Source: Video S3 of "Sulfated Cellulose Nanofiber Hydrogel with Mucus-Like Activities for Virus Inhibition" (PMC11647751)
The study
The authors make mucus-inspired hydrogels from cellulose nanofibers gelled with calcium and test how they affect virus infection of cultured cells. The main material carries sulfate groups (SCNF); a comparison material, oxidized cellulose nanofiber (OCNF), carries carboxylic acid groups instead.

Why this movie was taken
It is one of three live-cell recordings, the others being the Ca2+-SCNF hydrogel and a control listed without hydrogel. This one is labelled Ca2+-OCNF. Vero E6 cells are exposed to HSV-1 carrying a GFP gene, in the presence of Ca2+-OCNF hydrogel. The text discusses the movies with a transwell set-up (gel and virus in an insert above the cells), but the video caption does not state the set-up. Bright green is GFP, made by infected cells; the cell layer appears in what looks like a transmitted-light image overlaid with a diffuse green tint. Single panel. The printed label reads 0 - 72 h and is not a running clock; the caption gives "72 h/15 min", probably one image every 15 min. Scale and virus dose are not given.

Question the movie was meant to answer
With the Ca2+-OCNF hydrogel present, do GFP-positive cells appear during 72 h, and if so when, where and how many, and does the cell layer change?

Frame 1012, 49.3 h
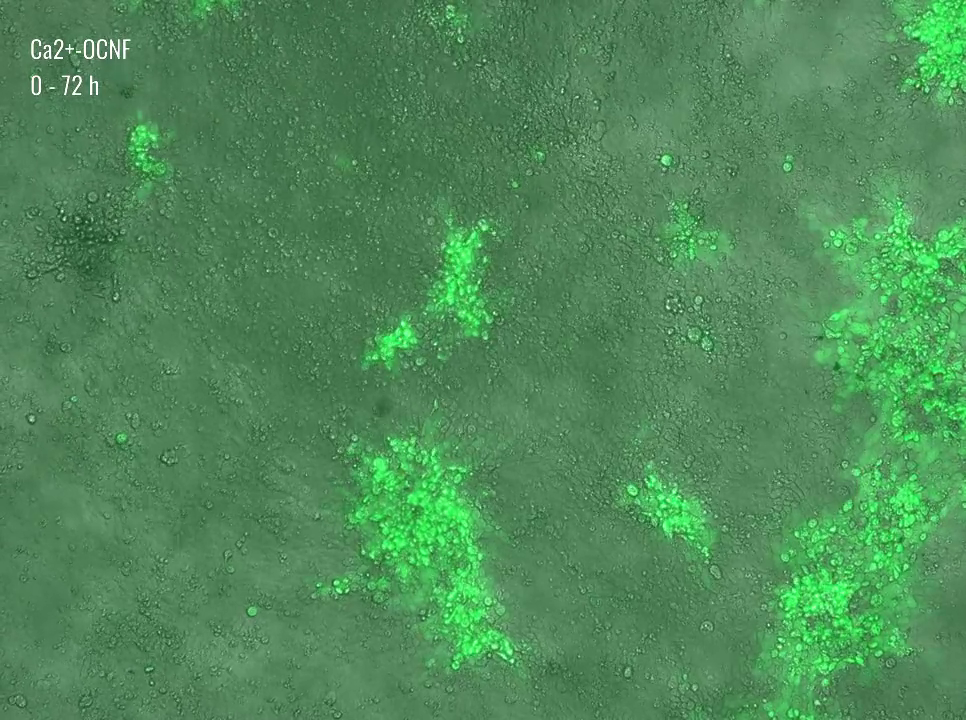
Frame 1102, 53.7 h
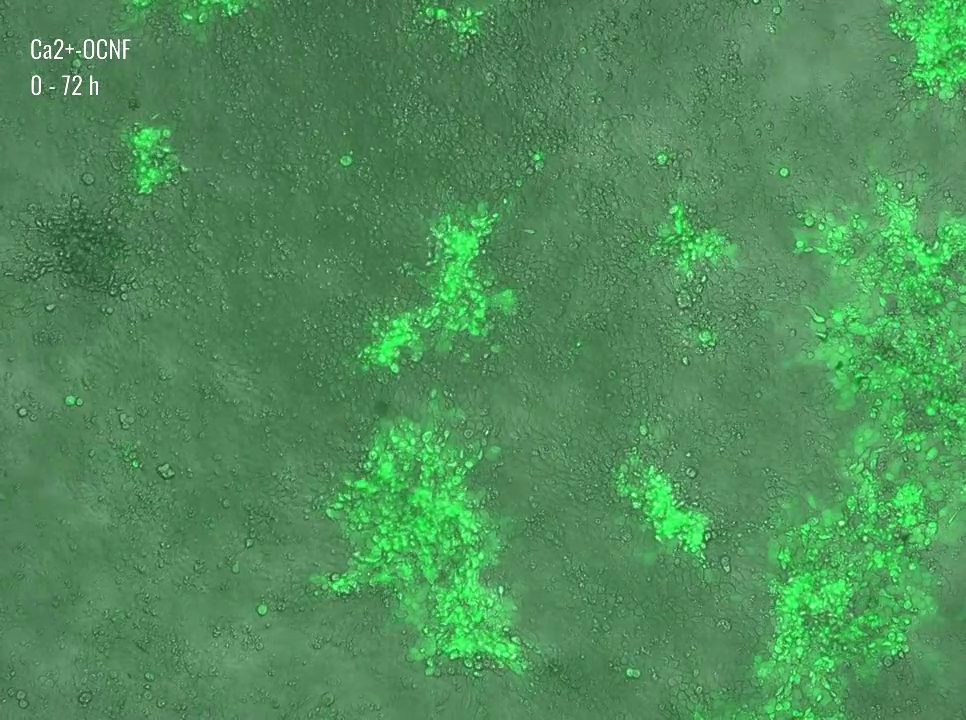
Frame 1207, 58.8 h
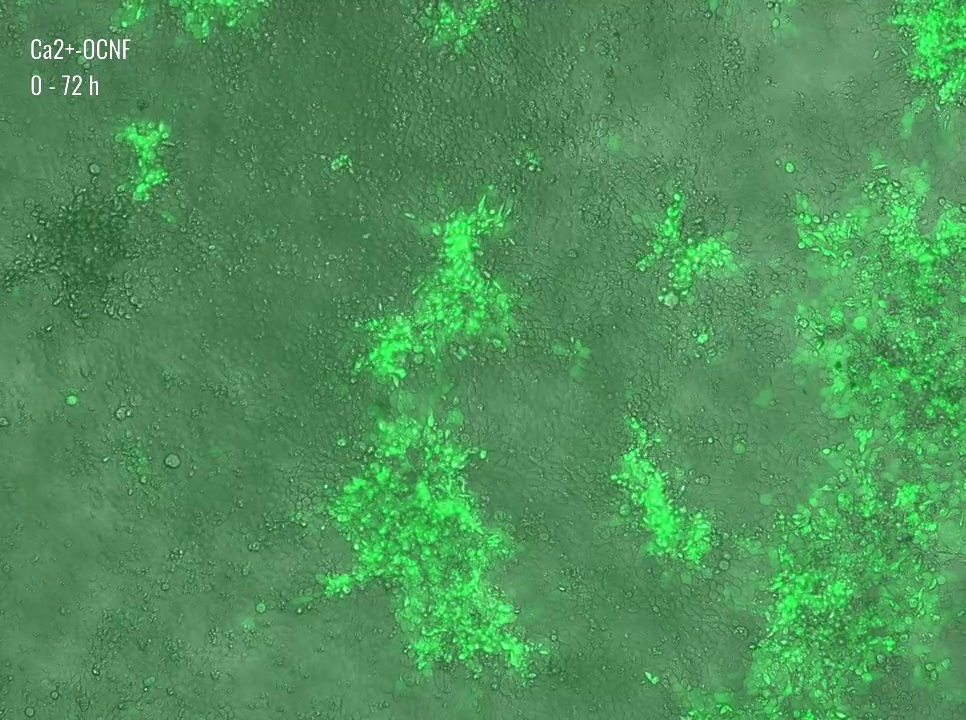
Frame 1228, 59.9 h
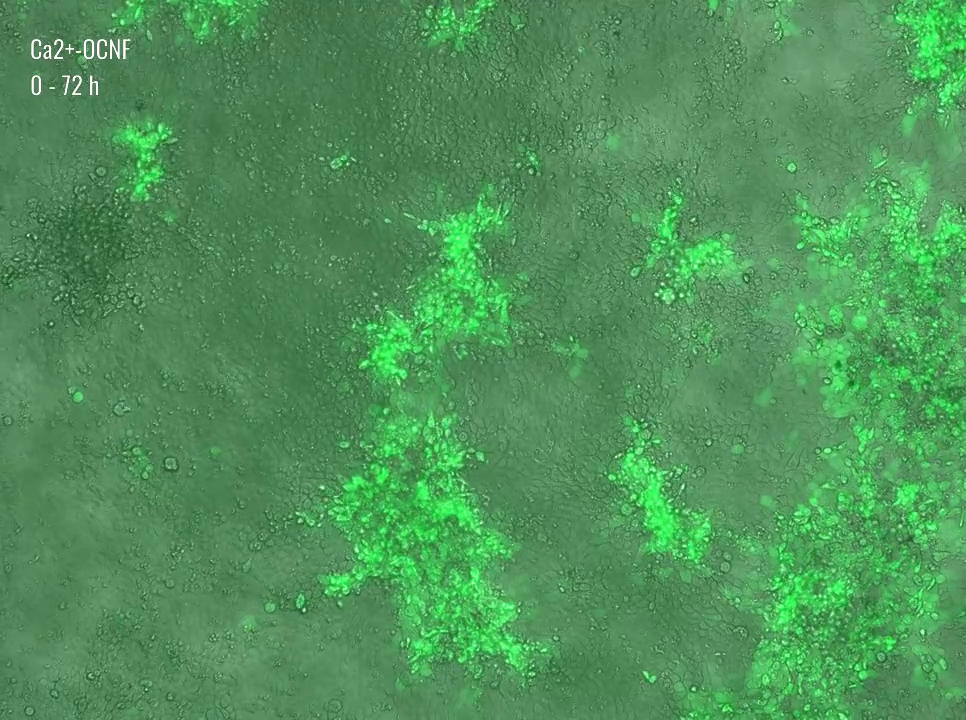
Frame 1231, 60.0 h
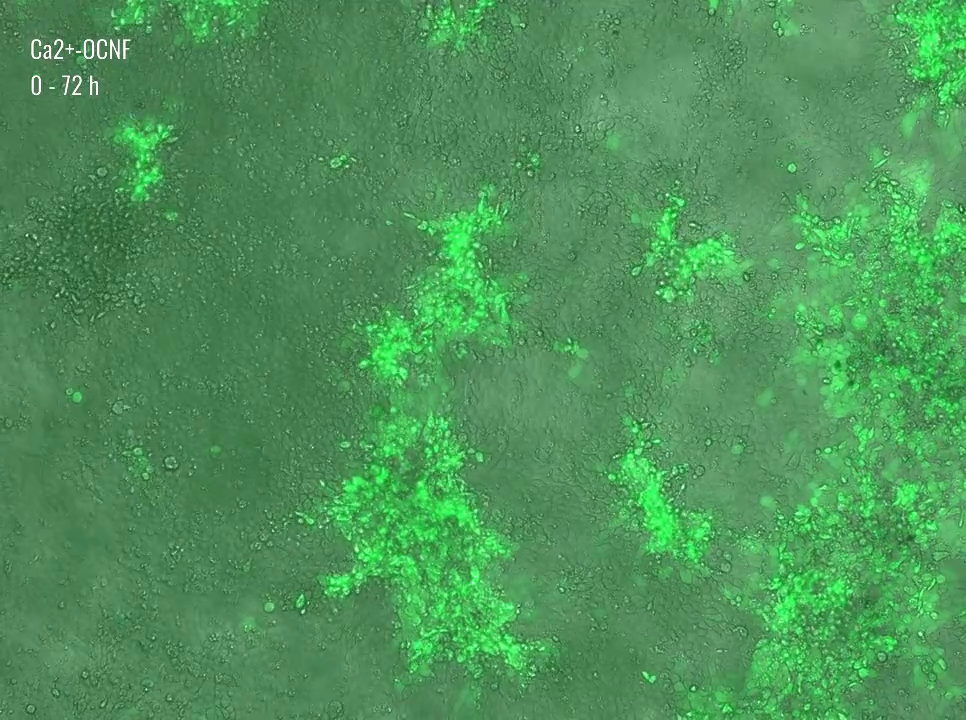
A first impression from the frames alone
A largely GFP-negative island persists for about a day beside and between active plaques. Seen: from about 49 to 72 h infected cells lie on most sides of this region, yet its interior stays attached and mostly GFP-negative. The few cells that gain signal there are isolated, and several stay weak and flat. Other gaps, such as mid-sheet to central, fill within a few hours of first brightening. The notes also record GFP-positive area levelling at about a quarter of the field while plenty of negative cells remain. Known: Vero E6 cells lack type I interferon genes but can make interferon lambda. Inference: the island may be partly protected by interferon lambda or another secreted factor, may hold infected cells with silenced GFP, or may receive less virus as neighbouring cells die. Dimming or bleaching could also contribute to the plateau.

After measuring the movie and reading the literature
Virus spread slows everywhere, not just one island
A patch of cells left unlit between herpesvirus plaques is not specially protected: in the two wells with plaques, 53 of 55 infection foci spread more slowly late in the recording, and a large unlit area remains even in the well without gel.

What cannot be settled comes first: these movies do not show why spread slows, whether dark cells hold virus, or whether other wells behave alike. There is one field per condition.

The first reader saw a patch of unlit cells between growing herpesvirus plaques and suggested protection. The patch is real: an attached layer with a few scattered green cells in frames 1012 to 1477.

Protection is not supported. I mapped when each place first turned green and compared the patch with same-size boxes elsewhere. Cells 10-20 pixels from the front at 49 h were reached within 12 h in 74% of the patch, more than in 68 of 74 boxes. From 58 h the patch fell below the middle (23%, above 32 of 76 boxes), which counts mildly for the reader, but it was never outside the range of other places. The box went from 3% to 24% green.

The more useful result is that spread slows everywhere in the two wells with plaques. Late in the recording 17 of 19 foci were slower with the OCNF gel, and 36 of 36 without gel. The two exceptions had not grown at all in the earlier window. Pooled front speed fell to 25% and 6% of its 38-45 h value. A second measure that ignores front length agrees. Foci that appeared early and late slowed in the same period, so the cause is probably shared by the well (inference). The gel is not required, because the control slows more.

Imaging problems are present. All movies jump in brightness at 45.5 h, and green cells dim with time. The slowing survives four detectors, though a texture detector shows a milder fall with gel. Artificial dimming cannot reproduce it but may add to it. How much stays dark depends on the detector: 32-57% in the control. Dimming also adds to the plateau the reader noted.

GFP here is driven by an immediate-early CMV promoter, so most dark cells are probably uninfected; this is untested. Aged or crowded cells, spent medium, products of dying cells or a secreted factor could each slow the front. Vero E6 can make interferon lambda after hantavirus infection, but nothing here identifies it.

The parts of the paper I read, with Fig 4 and Fig S11, give onset and endpoints only. Plaque arrest is known in interferon-competent systems. I found no account of this HSV-1 case, but the search was short.

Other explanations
1. Locally protected island (first reader), about 4%. For: nearly enclosed; below-middle rank from 58 h. Against: above most boxes at 49-55 h and never outside their range.
2. Diffusible antiviral factor acting field-wide, such as interferon lambda, about 15%. For: foci of all ages slow; Vero E6 secrete interferon lambda after hantavirus infection. Against: no stain or blockade; untested for HSV-1 here; other well-wide causes predict the same.
3. Infected but GFP-silent cells, about 5-10% as main cause. For: newly positive cells are dimmer late. Against: immediate-early CMV promoter; no obvious cytopathic change in negative areas.
4. Display change or dimming as main cause, about 5-8%. For: 45.5 h step, falling brightness, milder fall with the texture detector. Against: four detectors and dimming test; raw control front almost unchanged from 60 to 72 h.
5. Handling event at 45.5 h, about 10% as a contributor. For: step in all three movies; OCNF slows after it. Against: control slowing by 38-44 h.

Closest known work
Nearest: PMC8608315 (opened in part), a spatial model, said to agree with experiments, in which plaques grow linearly or arrest depending on local type I interferon. Same: plaque arrest with surviving cells. Differs: RNA virus and interferon-competent cells; it states that Vero cells do not produce interferon. Left as new: only a measured, field-wide late slowing of HSV-1 foci in Vero E6 in two wells, cause unknown.
PMC2887373 (opened in part): Vero E6 secrete active interferon lambda after hantavirus infection. Different virus; no arrest in the passages read.
PMC4621119 (opened in part): HSV plaques send a paracrine signal that raises DNA synthesis in uninfected cells ahead of the front, also in Vero. Those cells are then infected; no arrest.
PMC11838505 (search abstract only): late slowing in bacterial foci; analogy only.
PMC11647751 (source, opened in part): onset only.

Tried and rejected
Local protection: not needed, by box ranking, though the island ranks low after 58 h. Plaque age as cause: not supported, since late-born foci slow too. Dimming as sole cause: rejected, though it may add to the fall. Plateau as pure growth stop in OCNF: rejected. My first statement that over half of the control stays unlit: withdrawn as detector-dependent (32-57%). GFP area in the SCNF movie and early frames: not used, the background fit fails there. A last search aimed at HSV arrest in Vero was refused at the search limit.

